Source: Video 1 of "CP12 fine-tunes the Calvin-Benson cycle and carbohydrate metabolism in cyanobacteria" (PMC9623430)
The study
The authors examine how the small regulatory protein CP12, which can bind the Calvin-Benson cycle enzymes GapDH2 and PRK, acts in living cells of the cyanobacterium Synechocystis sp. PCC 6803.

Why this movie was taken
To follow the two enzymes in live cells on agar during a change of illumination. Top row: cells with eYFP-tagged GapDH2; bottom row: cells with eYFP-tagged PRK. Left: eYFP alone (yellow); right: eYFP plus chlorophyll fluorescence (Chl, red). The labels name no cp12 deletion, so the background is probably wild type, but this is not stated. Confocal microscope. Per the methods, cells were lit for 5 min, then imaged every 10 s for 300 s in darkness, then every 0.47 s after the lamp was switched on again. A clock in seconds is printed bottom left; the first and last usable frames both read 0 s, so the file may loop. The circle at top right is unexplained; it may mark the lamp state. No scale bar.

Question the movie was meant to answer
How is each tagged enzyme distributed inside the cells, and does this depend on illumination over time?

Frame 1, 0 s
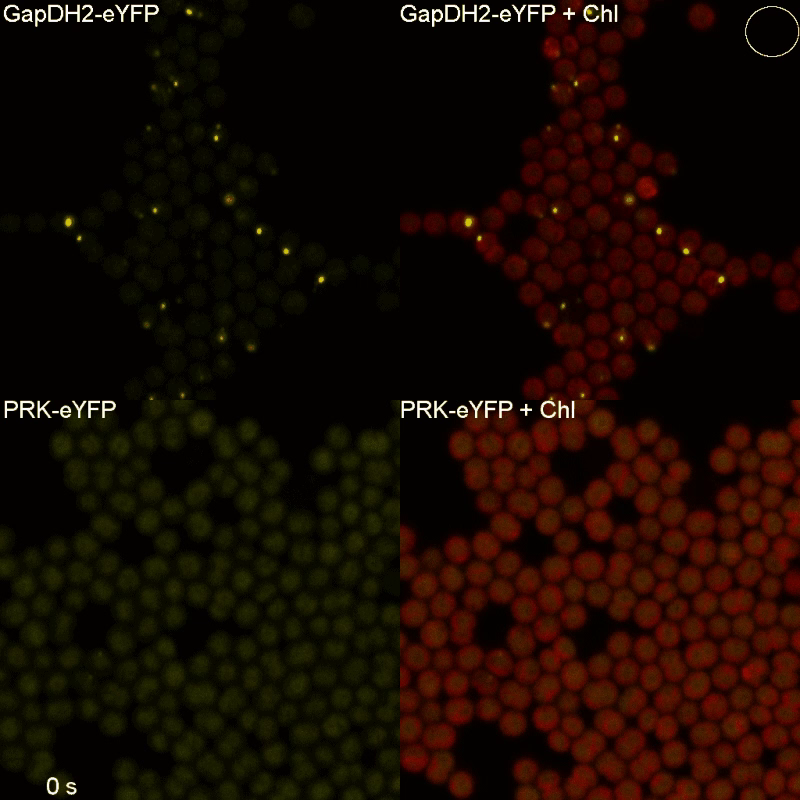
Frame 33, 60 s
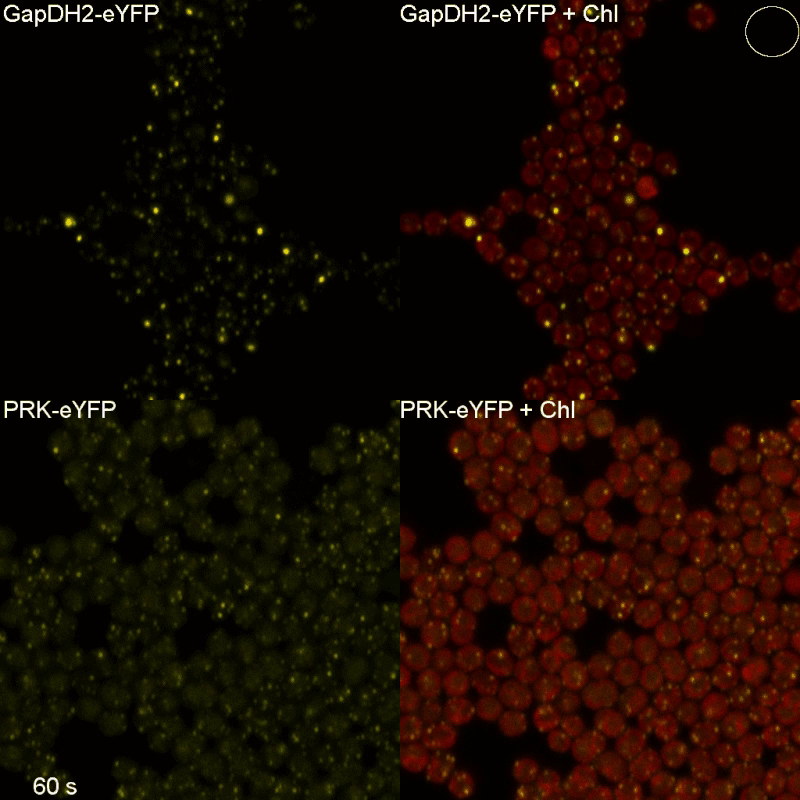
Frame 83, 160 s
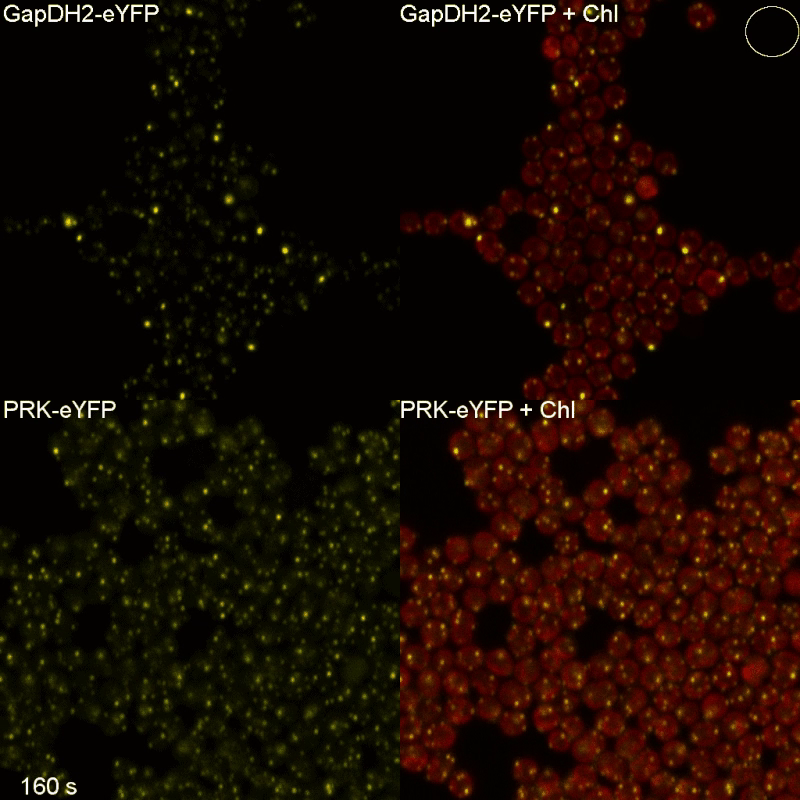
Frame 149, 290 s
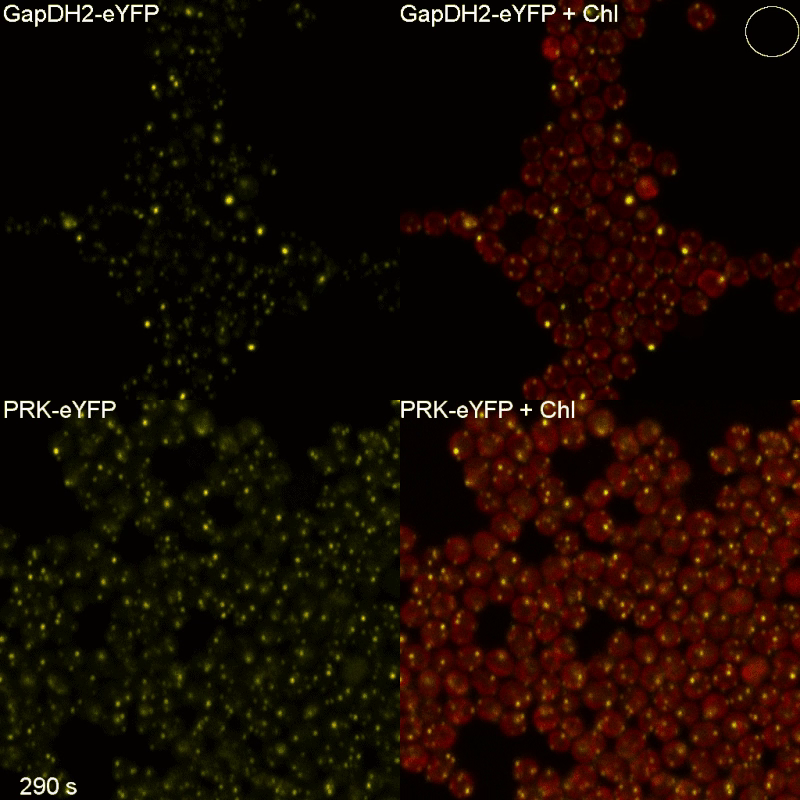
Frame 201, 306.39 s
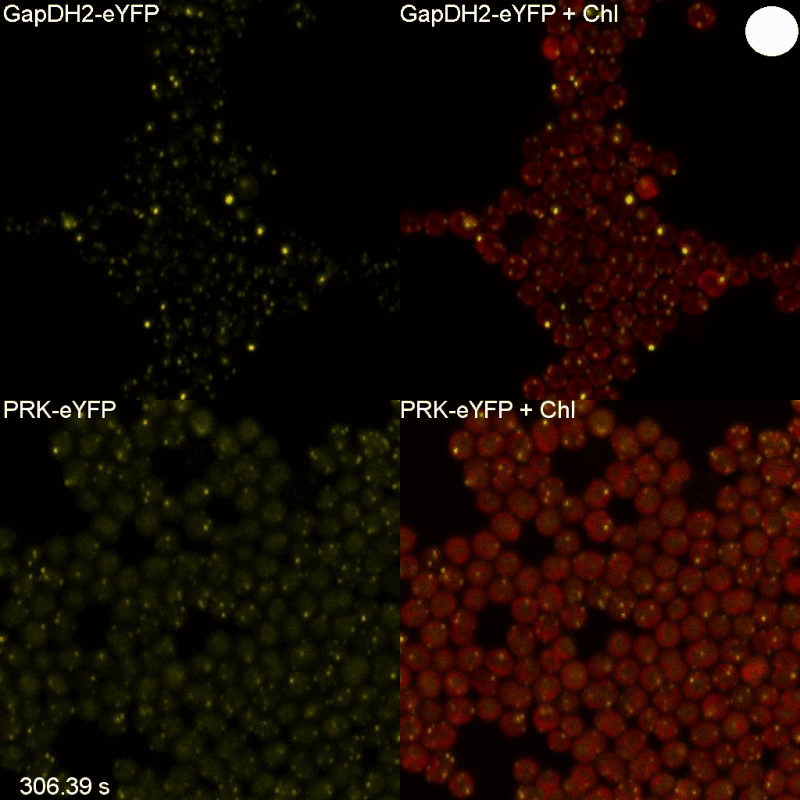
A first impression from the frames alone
Assembly and release run in opposite order: GapDH2 clusters first and is released last, PRK clusters last and is released first. Seen: GapDH2 foci are common by 20 s of darkness, while PRK foci start at about 30 s and plateau near 110-120 s. After the lamp marker fills, PRK foci are half gone by about 306 s and GapDH2 foci by about 313 s. Established: in vitro, CP12 binds GapDH before it recruits PRK. Inference: PRK may dock on, and undock from, a GapDH2-CP12 base in living cells, and the visible foci may report the assembly pathway of the complex. An independent redox threshold for each enzyme would give the same order. The strains were imaged separately and the movie shows one cycle.

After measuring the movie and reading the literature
GapDH2 clusters first and is released last
When the light goes off, one carbon-fixing enzyme (GapDH2) gathers into bright spots about 40-50 seconds before its partner enzyme (PRK), and when the light returns PRK leaves first; the movie shows this clearly, and the source paper already reports, plots and explains it.

What could not be tested comes first. To show that PRK docks on GapDH2-CP12, both enzymes must be timed in one cell, or PRK foci timed with CP12 cysteine variants. The movie has separate strains, one field and one cycle each, and no such experiment appears in the figures opened. The order is seen; the mechanism is inferred.

The order is clear. At 20 s of darkness bright foci are present in 48 of 68 GapDH2 regions but 2 of 114 PRK cells; PRK reaches 67 of 114 at 60 s. At 312.8 s, after light-on, 56 of 68 GapDH2 regions still have them against 4 of 114 PRK cells. On release, 90 of 90 scorable PRK cells are half gone before the GapDH2 median. On assembly, 91 of 92 PRK cells are later than the GapDH2 median, though 8 of 65 GapDH2 regions are later than the PRK median. Median half-times are 28 and 79 s in darkness and 11.2 and 4.7 s in light, and a second measure agrees. Brighter diffuse PRK could hide early foci, but injecting GapDH2-timed foci into PRK images costs only about 7 s. Two cautions: 14 of 68 GapDH2 regions already have bright foci at 0 s, and release times depend on whether images are 0.71 s apart (movie) or 0.47 s (methods).

The source paper reports all this. Fig. 1C,D plots it with flat cp12-deletion controls, the Results state it, and the Discussion says it verifies sequential assembly, as drawn in Fig. S1.

Sequential docking is likely (about 55%) but not alone. Fig. 6D shows GapDH2 clustering at light levels where PRK is mostly diffuse, which fits either a GapDH2-CP12 base or two redox thresholds. Later redox work is mixed: midpoints would have PRK oxidised first, operating potentials favour GapDH2, and CP12's N-terminal pair was not measured. The strains also differ: strong untagged GapDH2 band, unequal anti-GFP signal and non-identical NAD(P)H traces, though both grow well.

Left over is a small point: visible GapDH2 foci form before PRK foci, so clustering may not need much PRK. It is untested and PRK could be hidden.

Verdict: real, and already in the source paper; low interest.

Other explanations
1. Independent redox thresholds, with or without docking: about 35%. For: two light thresholds in Fig. 6D; in cells CP12's C-terminal pair is held about 23-35 mV more oxidised than thioredoxin while PRK's pair sits near it, which favours GapDH2 staying bound. Against its simplest form: by midpoint, PRK's C-terminal pair (-272 mV) should be oxidised before CP12's (-257 mV). CP12's N-terminal pair was not measured there.
2. Strain differences (untagged GapDH2, expression, NAD(P)H behaviour): about 10% as main cause, more as a contributor to the exact times. Seen in Figs. S5B, S6, S11; against, both strains grow about as well as wild type (Fig. S7). Not testable here.
3. Detection bias from brighter diffuse PRK: under 3% as the whole cause; about 7 s of delay.
4. Bleaching, drift or display scaling: under 2%; dark mean stable, order reverses within the same fields. GapDH2 does dim in the light phase.

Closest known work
Nearest: PMC9623430 (opened), the source itself: same finding, same movie, same interpretation. Nothing of the main finding is left as new.
PMC9514657 (opened, passages): states GAPDH is recruited by CP12's C-terminal pair first, then PRK; no kinetics in the passages read.
PMC3906501 (opened, passages): review; in pea leaves the complex dissociates in under 1 min in high light and re-association is evident within 1 min in low light; the two enzymes are not timed separately there.
PMC13214033 (opened, passages): redox potentials of CP12 and PRK disulfides in Synechocystis; bears on the threshold rival.
PMC9199185 (opened, passages): PRK cysteine pairs; no assembly order in cells in the passages read.
PMC12500658 (opened, keyword search only): no imaging match.
PMC6800369 (McFarlane 2019) and PMC2268787 (Howard 2008): tried, not in the open collection, not read.

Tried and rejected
Detection bias: injected foci shifted by only about 7 s. Metric dependence: same order with SD/mean and three focus-flux thresholds. The lowest threshold for counting foci was discarded because it scores 2-3 per cell at all times, that is, noise. Position in the PRK field: no effect. Bleaching: does not give a reversible, opposite order.
Went against or limits the reading: 8/65 GapDH2 regions assemble later than the PRK median; pre-existing GapDH2 foci at 0 s; strain differences in S5B, S6, S11; midpoint potentials give no simple support to thresholds, operating potentials do.
Clock: by eye the Fig. 1B GapDH2 panel at 10 s light looks more like the movie near 310 s than at 315 s; not settled.

